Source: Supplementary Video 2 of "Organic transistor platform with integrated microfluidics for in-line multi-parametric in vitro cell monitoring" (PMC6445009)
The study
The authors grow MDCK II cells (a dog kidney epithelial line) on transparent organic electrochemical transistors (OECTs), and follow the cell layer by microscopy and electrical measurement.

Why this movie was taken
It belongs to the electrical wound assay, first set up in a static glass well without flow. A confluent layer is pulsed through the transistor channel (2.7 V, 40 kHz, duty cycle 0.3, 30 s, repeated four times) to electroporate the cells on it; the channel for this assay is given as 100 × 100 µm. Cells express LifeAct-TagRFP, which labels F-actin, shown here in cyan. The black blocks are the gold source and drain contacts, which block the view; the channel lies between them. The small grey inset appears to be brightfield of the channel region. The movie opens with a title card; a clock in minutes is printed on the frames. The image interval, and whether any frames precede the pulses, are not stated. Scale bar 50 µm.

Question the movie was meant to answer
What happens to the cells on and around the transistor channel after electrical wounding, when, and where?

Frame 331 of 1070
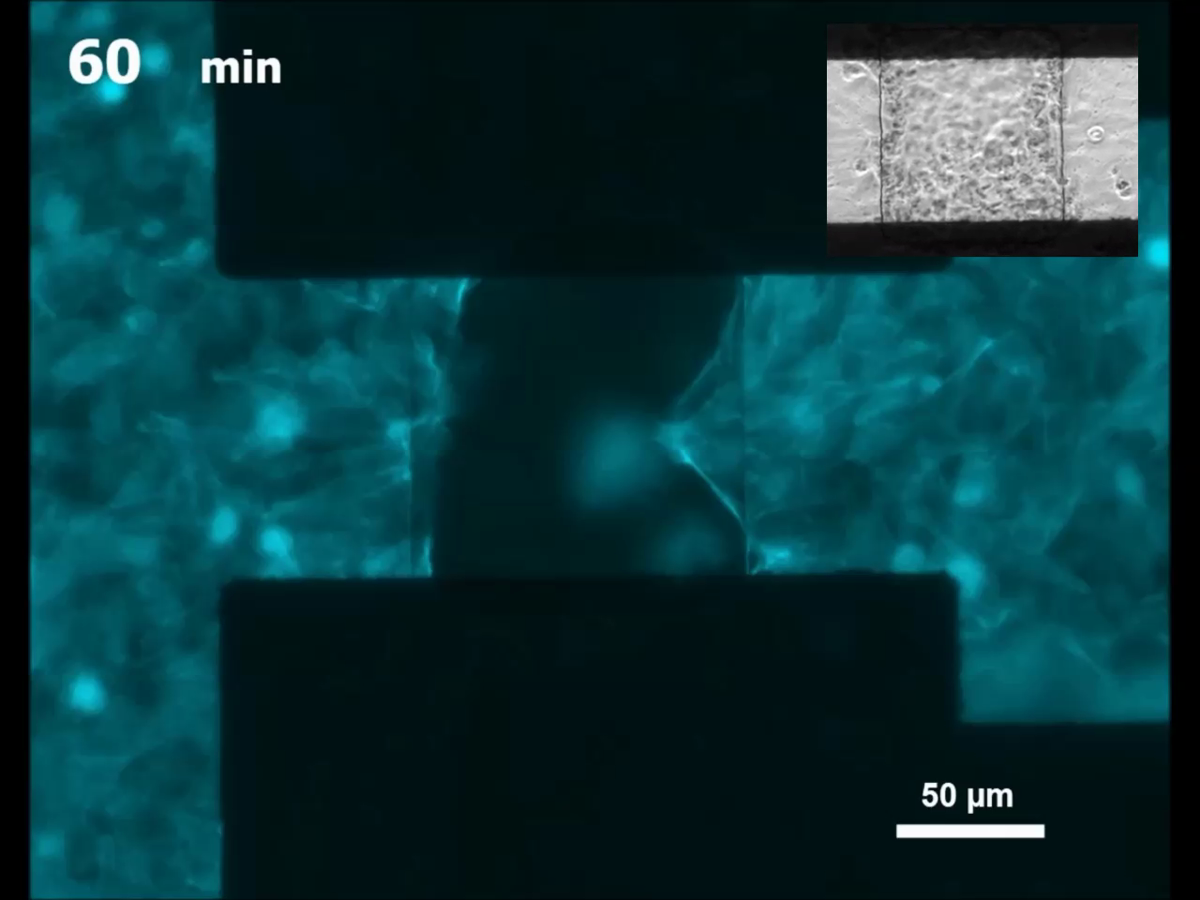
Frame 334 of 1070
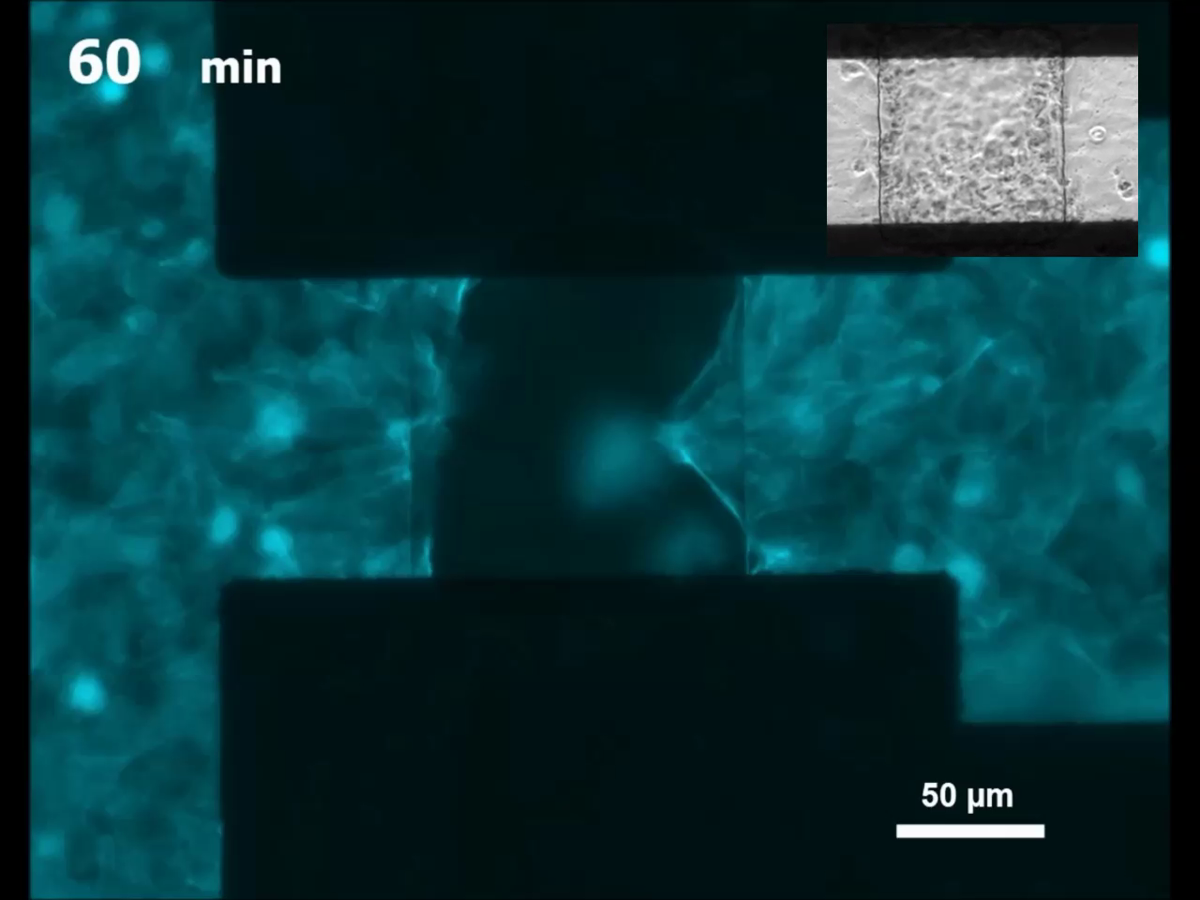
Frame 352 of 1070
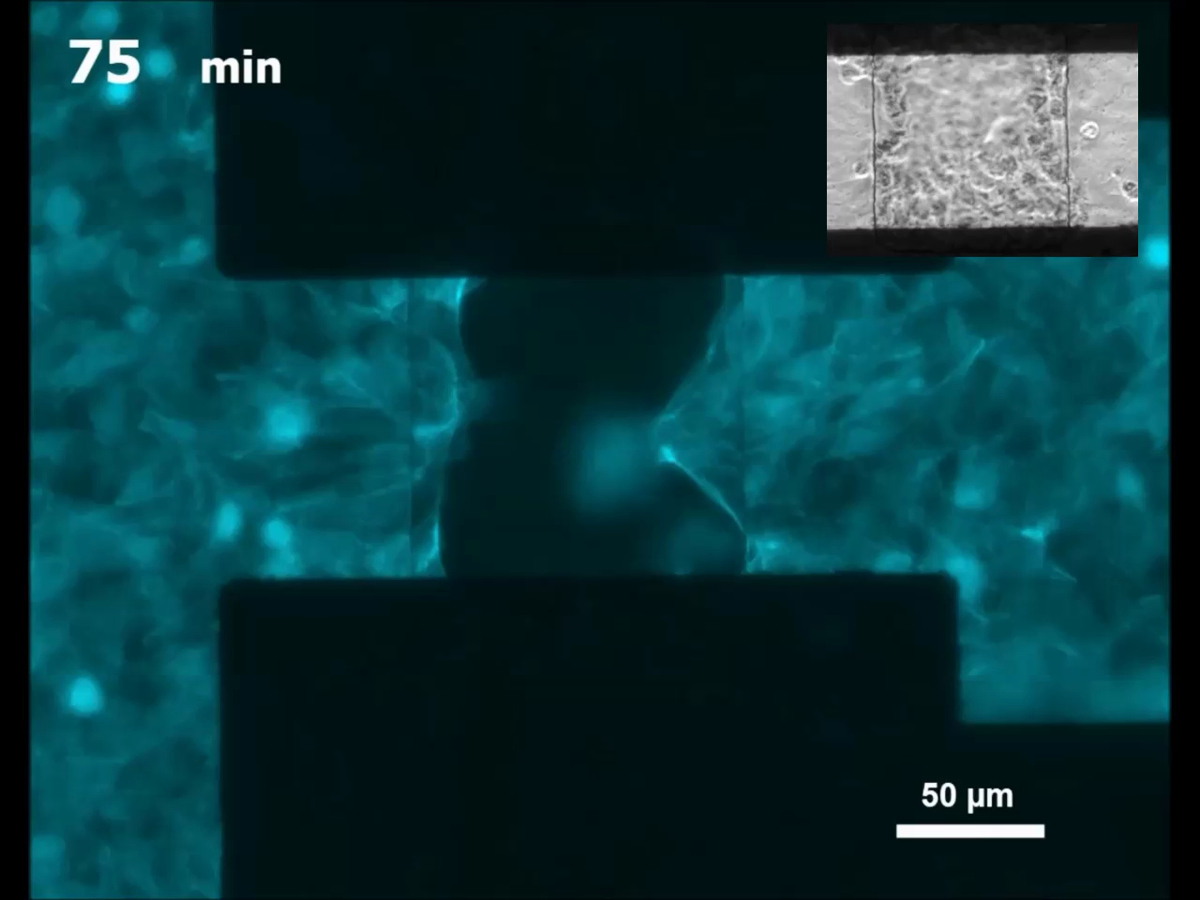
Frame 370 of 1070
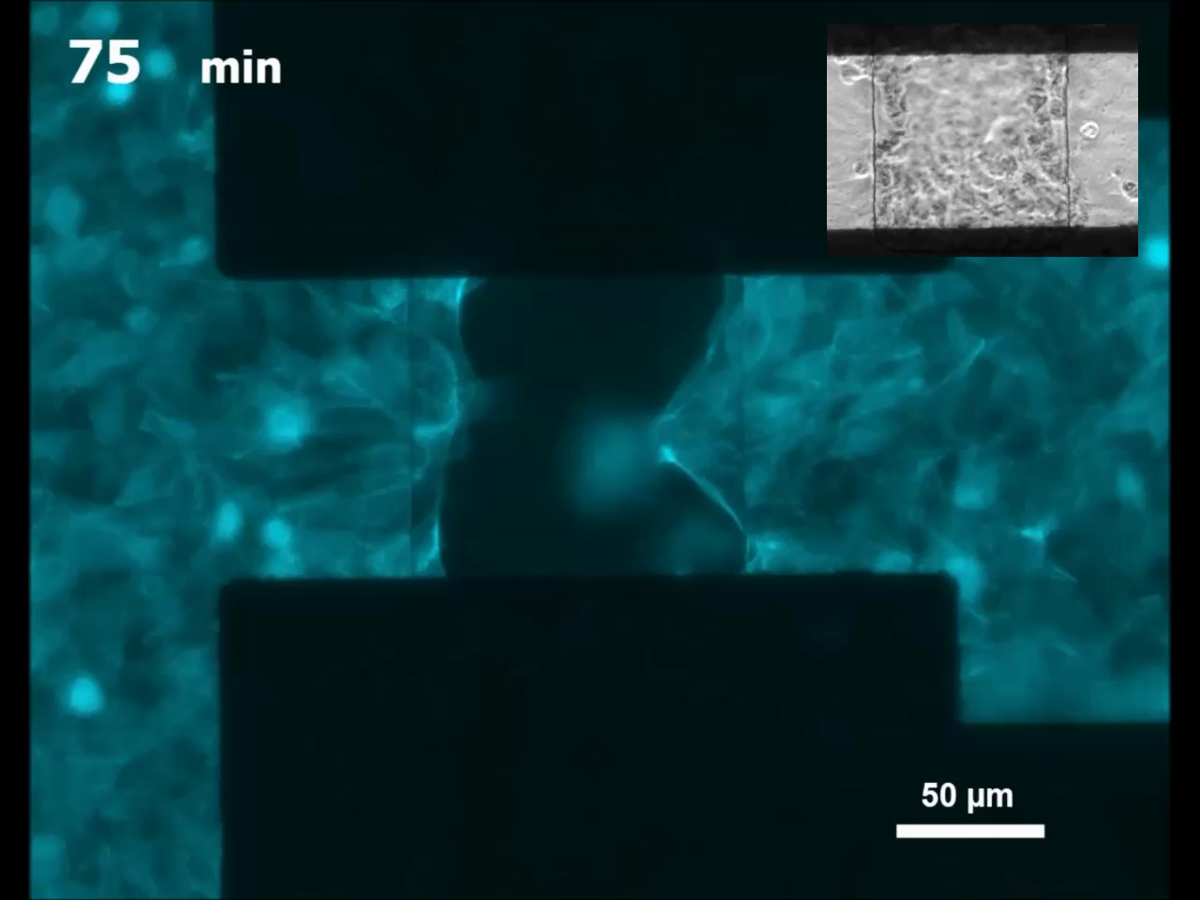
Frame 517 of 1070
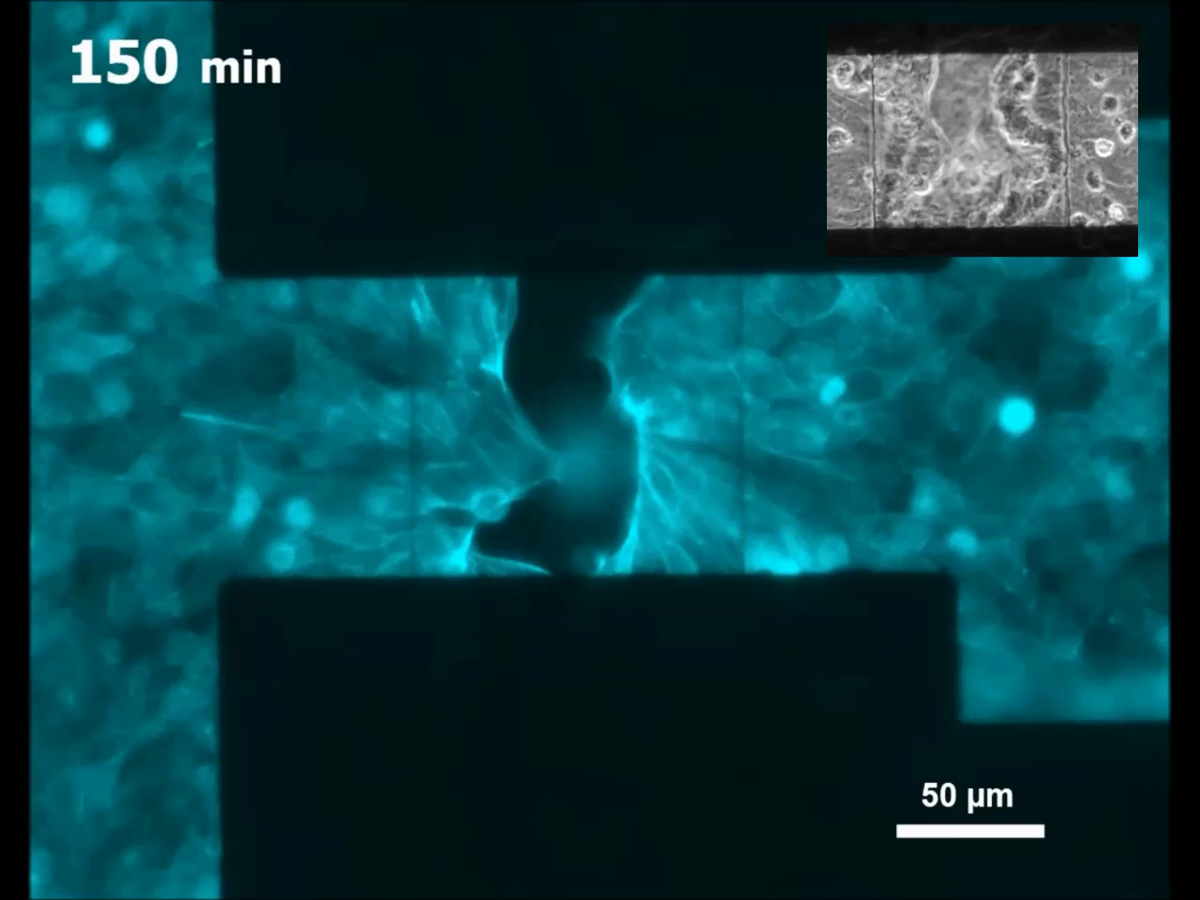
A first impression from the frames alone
The leading point slides sideways along the margin instead of simply stopping. Seen: the notes describe a halted wedge tip from 75 to 120 min. In the close-ups, the most advanced, F-actin-rich point moves along the margin. It lies roughly 58 µm below the upper contact at 75 min, 47 µm at 90 min, 34 µm at 105 min and 22 µm at 120 min (my estimates from the scale bar), while it gains only about 7-9 µm into the channel. The shift carries it past the blurred body's level and away from it. Inference: leadership may pass from cell to cell along the edge, either because the body blocks the first leader or because edge curvature and cable tension shift the favoured site of protrusion. In other MDCK work a leader is usually followed as one persistent cell, so a travelling leader position would be worth describing. Alternative: the upper flank simply filled in, and the point of greatest advance shifted geometrically.

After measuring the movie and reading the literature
Tip of healing cell sheet shifts sideways
In one movie of dog kidney cells refilling an electrically killed patch, the pointed front of one side shifted about 20 micrometres sideways over 45 minutes, and the tissue just behind it appears to have moved sideways with it, although no single cell could be followed.

No cell could be followed in this movie: there is no nuclear label and only one image per 15 min. Whether the same cell leads throughout is therefore untested, and everything below concerns one wedge in one movie.

After the cells on the transistor channel are killed, the right-hand MDCK sheet enters the gap as a wedge. The first reader saw its leading point slide toward the upper contact and suggested that leadership passes from cell to cell.

The displacement is real but not as described. The leading point lies 56-57 µm below the upper contact from 45 to 75 min, at 52 µm at 90 min, then at 34 µm at 105 min and 36 µm at 120 min. That is a jump from a blunted front, not a steady slide. Net forward gain is about 3 µm. The bright actin knot moves more evenly, from 62 to 41 µm. Contacts are fixed and distant tissue does not move along.

Tissue behind the tip appears to travel too. Optical flow gives about 17 µm toward the upper contact between 75 and 120 min, and six of six overlapping patch chains move 15-21 µm. This favours carriage of the wedge over a handover between cells or filling beside a fixed tip. The support is limited: of 12 non-overlapping patches that pass a forward-backward check, 9 move this way and 3 do not, and only 9 of 18 chain links exceed the mismatched-tissue threshold. The 105 min spike lies about 9 µm ahead of the carried tissue, so a new protrusion at the upper corner probably contributes. The edge row at the original tip depth stands still while the upper flank fills, as the filling rival predicts. I put carriage as the main cause at about 55%.

The cause is open. A blurred body lies ahead of the wedge, but debris covers the whole channel, and lower-flank tissue already has a sideways component before the stall. Tip tissue also keeps moving forward until 105 min, so this is not a clean stop and turn.

Video 3, the only comparable movie, forms no wedge: 0 of 1 repeats. The paper mentions two healing fronts and Figure 4 shows only end states of this assay. Additional leaders in one MDCK outgrowth (PMC6110746) and coherent motion along the border (PMC3591275) are known. What remains is a single unusual example of ordinary collective movement. Nuclear tracking at shorter intervals, with and without debris, would decide it.

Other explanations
1. Leadership relay as the main cause, about 20%; a minor share at 90-105 min is likely. For: the 105 min spike rises at the upper corner, away from the bright knot, about 9 µm ahead of the carried tissue. Against: tissue and knot move about as far as the tip.
2. Flank filling beside a tip cell that stays put, about 15%. For: the edge row at 55 µm depth stands still from 75 to 135 min (32.4, 31.8, 31.2, 29.4, 30.3 µm) while the row at 20 µm gains 24 µm; 3 of 12 non-overlapping patches are not carried upward. Against: knot, optical flow and the other 9 patches.
3. Artefact of drift, display or splicing, under 3%: contacts fixed, far tissue not moving along. The remainder is an unresolved mixture of carriage, relay and filling.
Causes, separate from the above and undecided. Blurred body blocks or deflects the tip: it lies at 61-63 µm depth ahead of the tip up to 75 min; against, lower-flank tissue already moves about 3 µm per step toward the upper contact at 45-60 min, before the stall, body position after 75 min was not measurable, and debris covers the whole channel. Pull along the cabled lower flank: fits that early motion, but tension was not measured.

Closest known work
PMC6110746 (passages opened; MDCK and HaCaT), the nearest: followers elect leaders, one leader dominates an outgrowth at first (phase 1), and more leaders form in the same outgrowth later (phase 2). Same: leadership depends on the group. Differs: no sideways shift of an existing wedge in the passages read.
PMC3591275 (passages opened; MDCK stencil wounds): before leaders appear, velocity parallel to the border is distributed like velocity normal to it, and neighbours move together. Same: coherent motion along the border is ordinary. Differs: no wedge turning sideways in the passages read.
PMC4309897 (passages opened): tangential tractions at gap edges average near zero but are non-negligible.
PMC12527913 (abstract; passages searched in a check gave only references): crawling at convex, purse-string at concave edges.
What is left as new: one example of a wedge tip whose surrounding tissue appears to move along the margin; not a new kind of behaviour.

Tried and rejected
Intensity thresholds for the margin follow the blurred body; replaced by a gradient path, which still misplaces the edge near the body at 30 min. The body track after 75 min was rejected because the peak jumps to the margin. The first patch matching had a mismatched-tissue 95th percentile of 0.75, so isolated vectors were discarded; repeated with three patch sizes, a forward-backward check, non-overlapping patches and optical flow. The later mismatch threshold (0.72) was measured with 24-px half-patches, whereas the non-overlapping patches used 18-px ones, which match more easily by chance. The left margin was traced: its tip lies near 50-60 µm depth at 105-120 and 165 min without a comparable march, but blur makes earlier times and 135-150 min unreliable. Correction to my first version: the tracked chains start about 11-20 µm behind the tip, not 15-30 µm.

